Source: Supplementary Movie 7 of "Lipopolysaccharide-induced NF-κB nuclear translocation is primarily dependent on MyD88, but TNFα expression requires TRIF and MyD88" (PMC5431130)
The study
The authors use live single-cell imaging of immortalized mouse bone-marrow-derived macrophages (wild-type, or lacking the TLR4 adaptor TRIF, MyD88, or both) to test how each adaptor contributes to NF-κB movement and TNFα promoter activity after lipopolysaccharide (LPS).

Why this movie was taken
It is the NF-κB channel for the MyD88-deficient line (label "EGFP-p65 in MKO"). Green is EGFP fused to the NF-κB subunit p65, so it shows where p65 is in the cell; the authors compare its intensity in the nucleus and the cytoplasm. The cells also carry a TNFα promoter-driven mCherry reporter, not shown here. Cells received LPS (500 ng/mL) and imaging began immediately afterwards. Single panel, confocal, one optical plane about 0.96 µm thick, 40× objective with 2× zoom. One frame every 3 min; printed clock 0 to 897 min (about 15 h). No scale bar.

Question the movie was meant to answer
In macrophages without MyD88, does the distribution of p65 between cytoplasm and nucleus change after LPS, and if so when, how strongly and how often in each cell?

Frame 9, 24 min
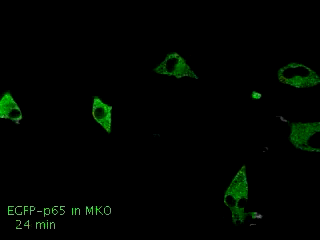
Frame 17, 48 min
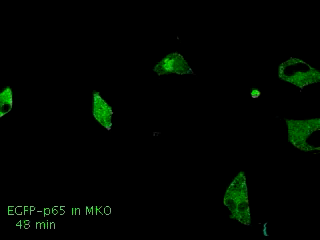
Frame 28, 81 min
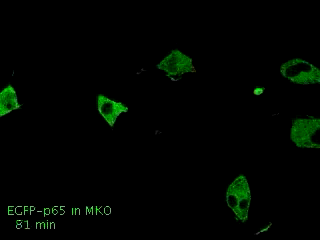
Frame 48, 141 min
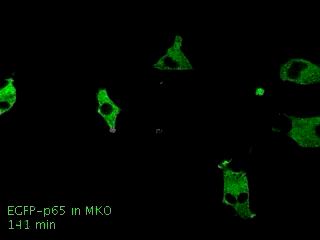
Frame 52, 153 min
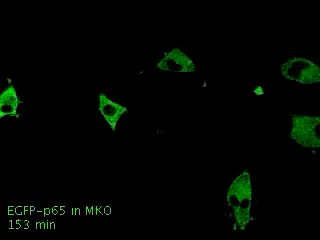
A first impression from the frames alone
The clear early p65 responders never divide in 15 h, while all three late, weak or unresponsive cells round up as if for mitosis. The spindle-shaped, triangular and tapered cells move p65 into the nucleus from about 24 to 48 min and stay spread to 897 min. The bright edge cell pulses late, if at all (48 to 93 min), the upper opposite-edge cell stays p65-poor, and the lower one is p65-poor when its nucleus is visible at 48 to 51 min. These three lose their nuclei and round up at about 504, 504 and 801 min. If chance, a perfect three-against-three split has odds of 1 in 20. Work in other cells has linked cell-cycle phase to NF-kB responses, so cycling cells may respond less through TRIF, or a strong TRIF response may favour arrest. A serious alternative is position: the dividing cells lie partly outside the scanned area, so they may receive less light, and light damage could stop division in fully scanned cells. The groups also blur, because the bright edge cell probably pulsed.

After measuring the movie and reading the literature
Late or weak LPS responders later entered mitosis
In one movie of six MyD88-deficient macrophages, the three that moved NF-κB into the nucleus latest or not at all (3 of 3, against 0 of 3 early ones) later rounded up as if to divide, but one of those three responded quite normally, and strongly responding cells of two other genotypes also entered mitosis.

The test that would decide this, more MyD88-deficient cells with a cell-cycle marker and a no-LPS control, cannot be run: the paper supplies one p65 movie of this line, with six cells.

The first reader saw three early p65 responders that never divided against three late, weak or silent cells that rounded up. I measured how far each nucleus filled with p65 and checked the cells by eye.

The fates are right: 3 of 3 edge cells and 0 of 3 interior cells rounded. The upper-right and left cells lost their nuclei at about 507 and 513 min, the lower-right at about 801, with mitosis-like rounding in bright field. But 'divide' is too strong: the upper-right cell bubbled into several bodies, the left ended with several small nuclei, and the lower-right was only re-spreading at the end.

The response grouping is weaker. The left cell pulsed unmistakably, to about 0.59 at 72 min, more than the non-rounding tapered cell at 0.48, and with timing average for this genotype (mean peak 78.5 min). The upper-right barely responded (0.11). The lower-right nucleus is partly outside the frame; what is visible is p65-free. Onset order separates the fates (1 in 20 one-sided, chosen after looking). Scoring the left cell as a responder leaves 1 of 4 responders and 2 of 2 non-responders rounding (p = 0.20).

Other genotypes speak against a general rule. In the TRIF-deficient movie, 1 of 3 tracked early responders, wholly in the field, divided at about 429 min. In wild type, 1 of 9 cells, an early responder, rounded at 777 min and burst at 882. These cells have MyD88, so a TRIF-only effect is not excluded; and 0 of 9 wild-type cells divided cleanly, which fits arrest of responders. At least two double-knockout cells inside the field divided, so full scanning does not by itself block division, though position and fate are inseparable in the main movie.

The idea is plausible. RelA responses to TNF are delayed or reduced in S phase while division proceeds (PMC4869934), and TLR4 through TRIF can arrest human macrophages, reportedly without NF-κB (PMC7109521). The source paper does not report the relation: it excluded every cell that divided during imaging. That exclusion is the most useful point here.

Seen: rounding, onset order, counterexamples. Untested: cause, cell-cycle phase, light. I judge coincidence most likely (about 60%), with cell-cycle gating the leading biological rival (about 18%).

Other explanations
1. Cell-cycle gating: cells in S phase at LPS addition respond late or weakly, then divide (about 18%). For: described for TNF in HeLa and SK-N-AS (PMC4869934); upper-right and lower-right fit. Against: the left cell rounded within minutes of the upper-right cell, yet pulsed clearly. Needs a cycle marker: cannot be run.
2. TRIF-dependent arrest of responders (about 10%). For: TLR4/TRIF causes MyD88-independent G0 arrest in human macrophages (PMC7109521); clean divisions appear in the TRIF-deficient and double-knockout movies and in 0 of 9 wild-type cells. Against: that arrest was reported as NF-κB-independent; the left MKO cell and one wild-type cell responded and still rounded; one field per genotype, of differing density. Needs no-LPS controls: cannot be run.
3. Edge position or light dose (about 8%). For: 3 of 3 rounding cells are cut by the edge and 0 of 3 whole cells rounded, so position is fully confounded here. Against: one imaging protocol is described for all lines, and whole-field cells divide in the TRIF-deficient and double-knockout movies, so full scanning does not by itself stop division. A light effect special to this line, or abnormal mitoses caused by light, is not excluded.
4. Misreading of cropped nuclei, mainly lower-right (about 4%).

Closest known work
Nearest: PMC4869934 (opened at passages). Live imaging of HeLa and SK-N-AS; TNF-induced RelA entry is delayed or reduced in S phase while the cycle proceeds; stimulation in late G1 gives a strong response and a longer cycle. Same: weak responders still go on to divide. Differs: TNF, tumour lines, many cells, known phase. What would be left as new is only the setting: LPS through TRIF alone in mouse macrophages, n = 6, phase unknown.
PMC7109521 (opened at passages): TLR4 arrests human macrophages in G0 through TRIF, independently of MyD88 and NF-κB. Same: TRIF signalling against cycling. Differs: primary human cells, population markers, NF-κB not causal.
PMC5431130 (source, opened): MKO heterogeneity, dividing cells excluded.
PMC4604146 (abstract only): raised RelA slows proliferation of mammary epithelial cells.
My searches (22-24, 35-38) returned no paper linking single-cell TRIF-only p65 timing to later mitosis in macrophages; this is not proof of absence.

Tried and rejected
Amplitude as the separating variable: rejected, left (0.59) exceeds tapered (0.48), a check. 'Early responders never divide' as a rule for all genotypes: rejected by one TRIF-deficient cell and weakened by one wild-type cell that rounded and burst; for MyD88-deficient cells it is untested beyond these six. Light dose as a general block on division: rejected by whole-field divisions elsewhere. Discarded as unreliable: darkest-patch readings for lower-right at 18-45 min and whenever its nucleus leaves the frame; wild-type traces after a tracking gap at 6 min (the early filling is visible by eye); one TRIF-deficient trace near the caption. Double-knockout p65 was not measured. No pooled comparison of division rates between genotypes was made: one field each, of different density.

